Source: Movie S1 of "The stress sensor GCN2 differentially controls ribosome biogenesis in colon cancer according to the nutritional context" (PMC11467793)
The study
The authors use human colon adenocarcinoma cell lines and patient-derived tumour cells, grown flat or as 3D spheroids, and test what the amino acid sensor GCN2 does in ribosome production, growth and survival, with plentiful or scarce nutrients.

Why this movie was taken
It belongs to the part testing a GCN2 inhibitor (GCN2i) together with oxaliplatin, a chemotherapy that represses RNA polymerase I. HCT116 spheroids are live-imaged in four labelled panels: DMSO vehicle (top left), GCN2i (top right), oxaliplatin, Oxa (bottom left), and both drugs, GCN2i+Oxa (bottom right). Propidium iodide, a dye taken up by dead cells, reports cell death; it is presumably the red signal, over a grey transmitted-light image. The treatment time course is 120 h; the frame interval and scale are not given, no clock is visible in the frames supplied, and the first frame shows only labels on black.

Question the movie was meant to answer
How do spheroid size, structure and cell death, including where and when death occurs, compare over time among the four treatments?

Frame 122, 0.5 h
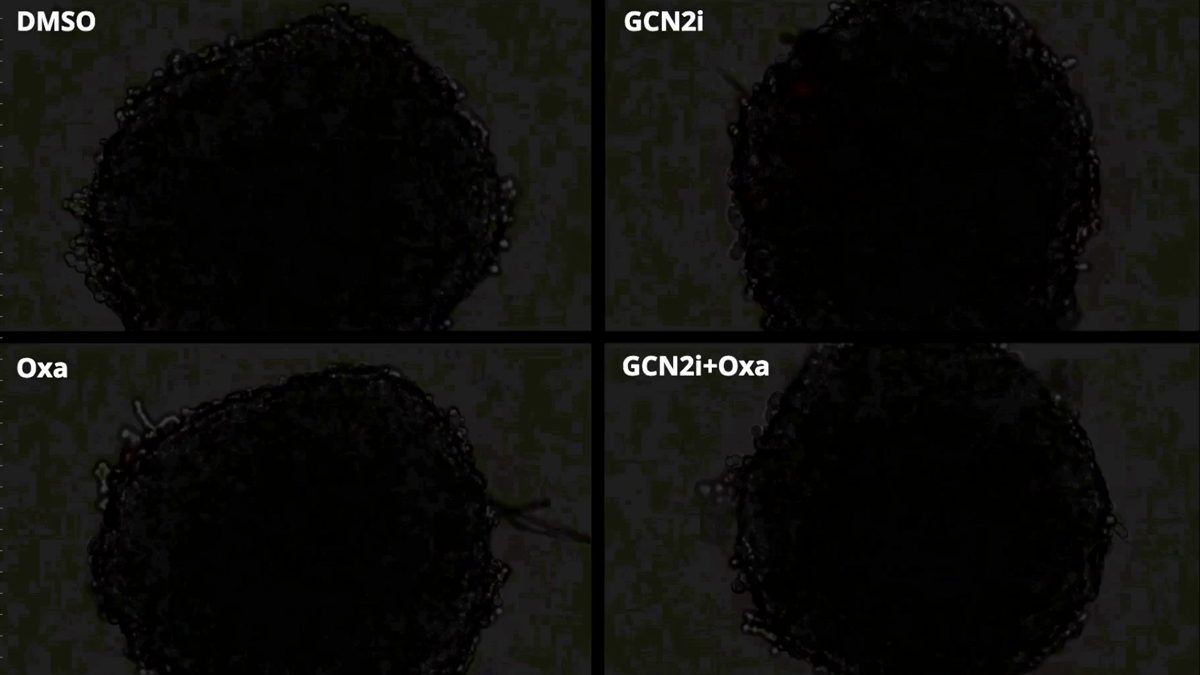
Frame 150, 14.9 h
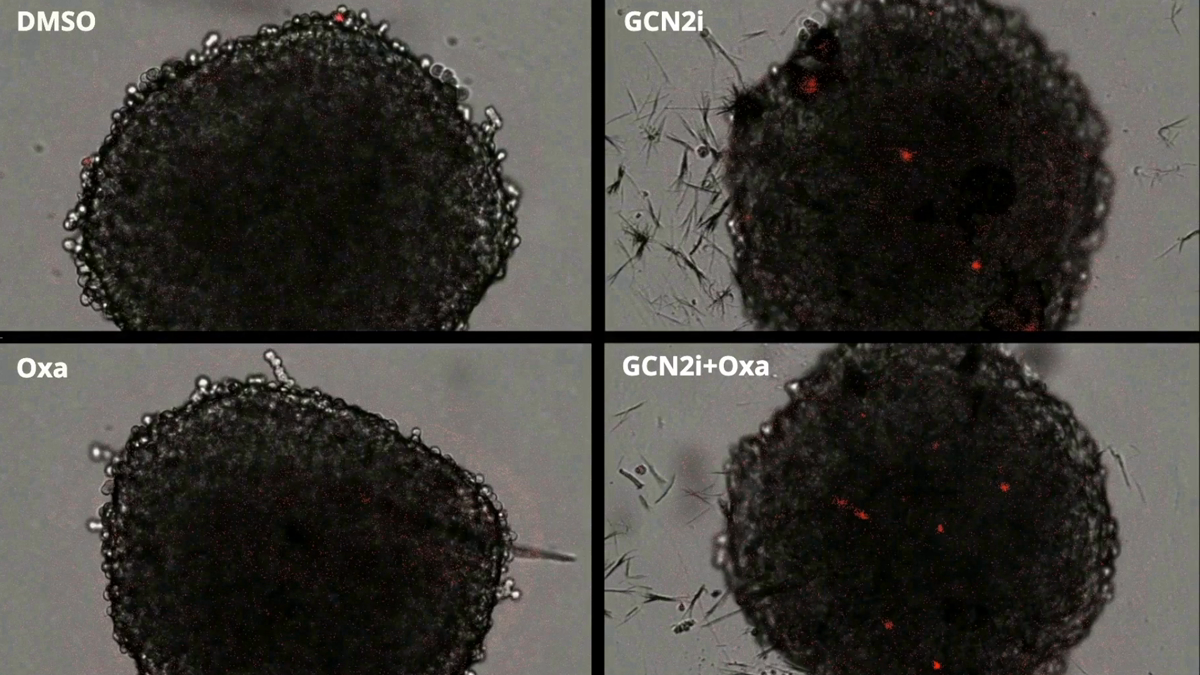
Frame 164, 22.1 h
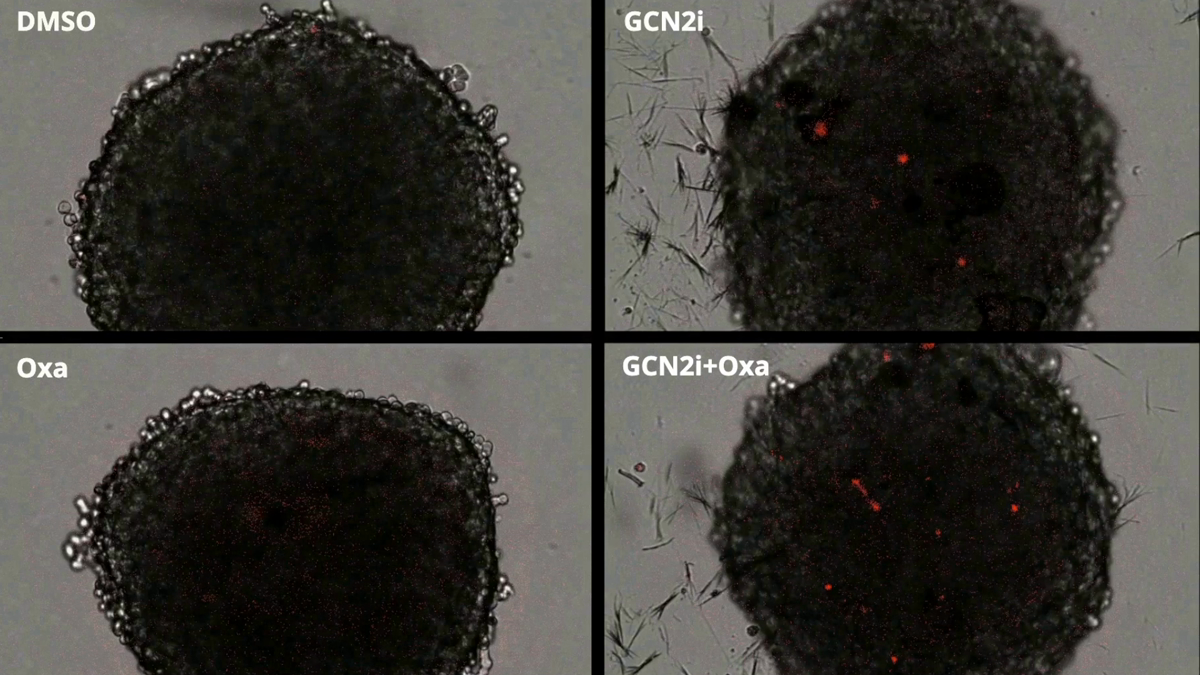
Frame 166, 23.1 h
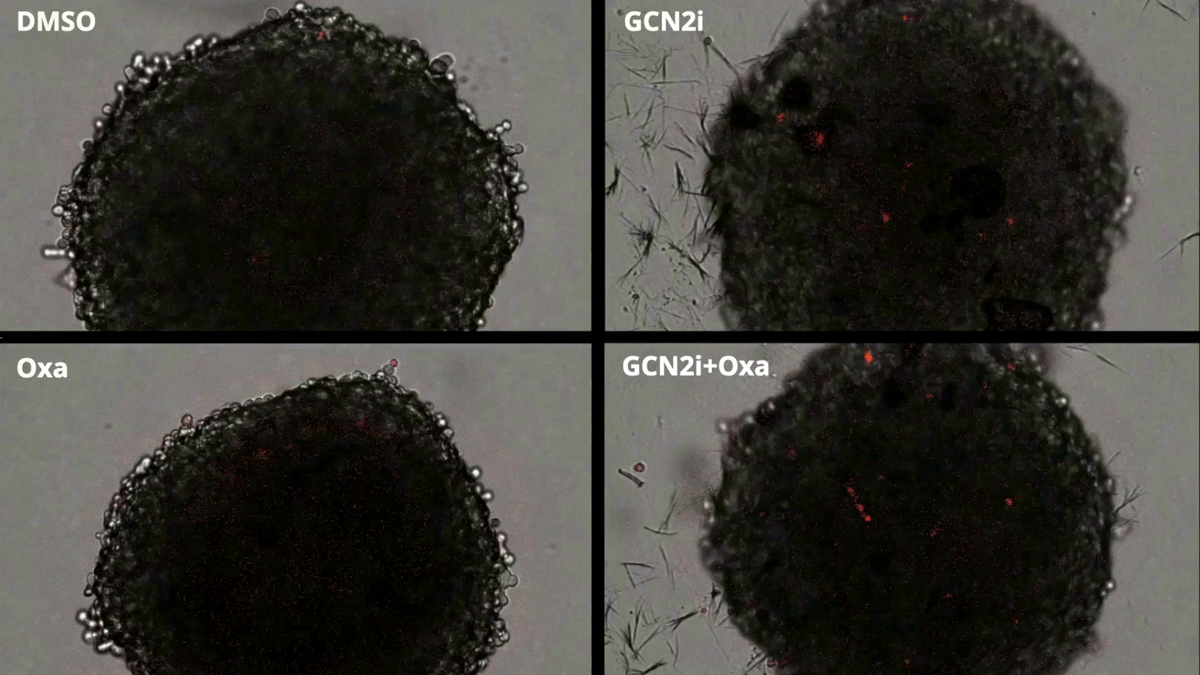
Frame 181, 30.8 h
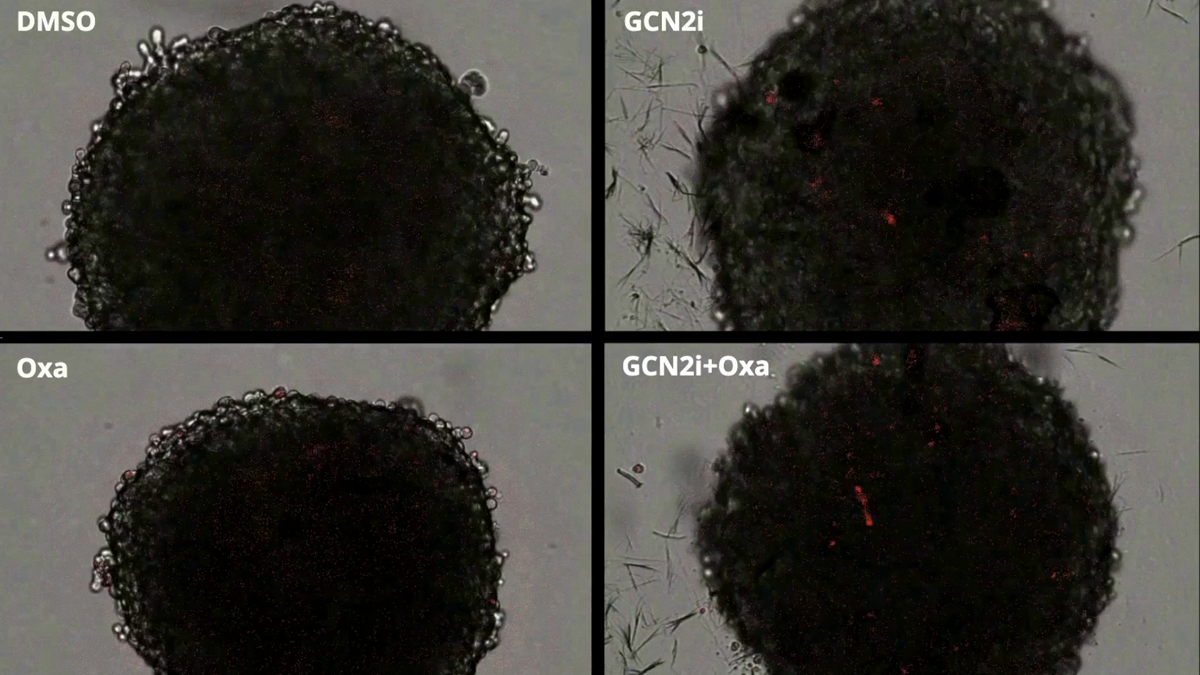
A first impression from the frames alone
GCN2 inhibition may release the oxaliplatin growth hold before the cells die. Frames: by about 31 h the GCN2i+Oxa spheroid is roughly 10% wider than at its start, similar to DMSO, while the Oxa spheroid has gained nothing and later shrinks. The combination dies massively only afterwards. Knowledge: oxaliplatin in HCT116 causes p53-linked arrest and nucleolar stress, and GCN2-eIF2α signalling restrains translation. Inference: without GCN2 signalling, cells may keep growing despite platinum damage, and this unrestrained growth could turn a tolerated arrest into death. The order of events (growth, then death) differs from a simple sum of two toxicities. Alternatives: looser packing, flattening, cell swelling, early shedding or a focus change could widen the outline without growth, and the combination spheroid started about 10% narrower.

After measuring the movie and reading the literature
Wider drug-treated spheroid is not proof of growth
In one film with one tumour ball per treatment, the ball given both drugs widened before most of its cells died, but the ball given the GCN2 inhibitor alone widened even more, so the widening is no evidence that blocking GCN2 released a growth hold, and its cause was not tested.

What could not be tested comes first: this film has one spheroid per treatment and no measure of cell number, DNA synthesis, translation or depth. It cannot show that growth was released, nor prove what else caused the widening.

The observation itself holds in the one combination spheroid. The film is 16 stills about 8 h apart. By 32 h the spheroid given both drugs was 11.7% wider, DMSO 8.8% wider and oxaliplatin 2.8% narrower; two further edge methods gave 11.5%. Dead-cell signal stayed at 0.3-0.4% of its area from 8 to 32 h, then rose to 4.2% at 48 h and 25% at 64 h. Two cautions: from 8 to 32 h only its left edge moved, and over a third of the gain came in the first interval, when the focal plane changed.

The arm left out of the first reading matters most. The inhibitor-only spheroid widened 20.7% by 32 h. If each drug simply acts on outline size, the combination should have widened 1.054-fold from 8 to 32 h; it widened 1.070-fold, and by radius 1.053 against 1.059. This agreement is rough. Counted from 0 h the combination exceeds the prediction by about 3-7%; at 16-24 h counted from 8 h it falls below it. So the size data need no interaction, but cannot exclude a modest one.

Why the inhibitor widens a spheroid is untested. Looser packing is plausible: the paper shows a smaller compact core (Fig. 2F), and light absorption in the inhibitor spheroid's middle and outer zones did not rise as it widened. Against that, part of the fall coincides with the focus change, its core darkened, and the combination spheroid darkened throughout. Published HCT116 images are mixed: the inhibitor spheroid looks wider in two panels, equal in two and smaller in Fig. S8I, the figure of this very experiment. An absorption estimate of mass was highest in the combination, which favours growth, though oxaliplatin alone was nearly as high.

Against released growth, the paper reports that the inhibitor slows HCT116 growth, lowers 47S RNA within hours and lowers protein synthesis, and that with oxaliplatin cell mass falls further at 48 h. These are mostly flat cultures. In melanoma cells GCN2 inhibition raises protein synthesis, so the mechanism is possible elsewhere.

I put ordinary combined single-drug effects at 65%, loosening as their cause at 45%, and released growth at 10%. Both inhibitor spheroids began smaller, so chance remains a serious rival.

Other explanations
1. Release of the oxaliplatin hold: about 10%.
- For: the combination widens like DMSO and Oxa does not; integrated optical density at 32 h is highest in the combination (1.56, v 1.49 Oxa, 1.43 DMSO, 1.33 GCN2i).
- Against: GCN2i alone widens more; Oxa's optical proxy rises too, so an Oxa hold is not shown by it; in HCT116 GCN2i lowers growth, 47S, puromycin incorporation and mTORC1 marks; GCN2i lowers 48 h cell mass under Oxa from about 44 to 12% (Fig. 7D), siGCN2 from about 60 to 11% of control (S8G). These are 2D and 48 h is after death starts, so they do not test 8-32 h spheroids.

2. GCN2i spheroids truly grow faster in 3D, with or without Oxa: about 10%. A sphere of the GCN2i radius would gain about 69% in volume by 32 h against 33% in DMSO (from a check radii). Against: 2D growth falls and S8I does not show a larger GCN2i spheroid.

3. Cell enlargement in G2/M (FUCCI shift, Fig. 6A): about 10%; no cell size data.

4. Single-spheroid and starting-size variation: cannot be excluded, about 20% as the main cause. Both inhibitor spheroids began about 10% smaller.

5. Focus or segmentation alone: about 5%; may explain part of the 0-8 h step.

6. Shedding halo: real from 40 h, not clear before.

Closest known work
Nearest: PMC11467793 (source, opened). Same movie and drugs. Reports reduced growth and compaction with GCN2i, peripheral death with both drugs. Left as new: only the unreported early widening in one combination and one GCN2i spheroid, cause unknown.

PMC11876863 (passages opened): GCN2iB in unstressed A375 melanoma causes excess protein synthesis and ribosome biogenesis with loss of viability. Same direction as the proposed mechanism; differs in cell type, inhibitor and no oxaliplatin; opposite to what the source reports in HCT116.

PMC9146796 (passages opened): oxaliplatin inhibits HCT116 spheroid growth (70% over 7 days), and volume from outer diameter correlated with cell count. No GCN2 inhibitor. This speaks against dismissing diameter as a growth proxy in general.

PMC4477940 (passages opened): GCN2 raises translation of a p21 variant under nutrient stress; no platinum.

Searches showed no paper on early widening with this pair; titles and abstract openings only.

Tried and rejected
Held stills as independent time points: rejected. Focus alone: unlikely (GCN2i refocus). Magnification: no change seen horizontally, check incomplete. Two extra edge methods and left/right edges: widening stands, but is one-sided in the combination. Optical density as mass or looseness: not decisive, points both ways. Late GCN2i optical values (after about 88 h) not used because red glow entered the normalisation. Published images as replicates for GCN2i widening: mixed by eye.

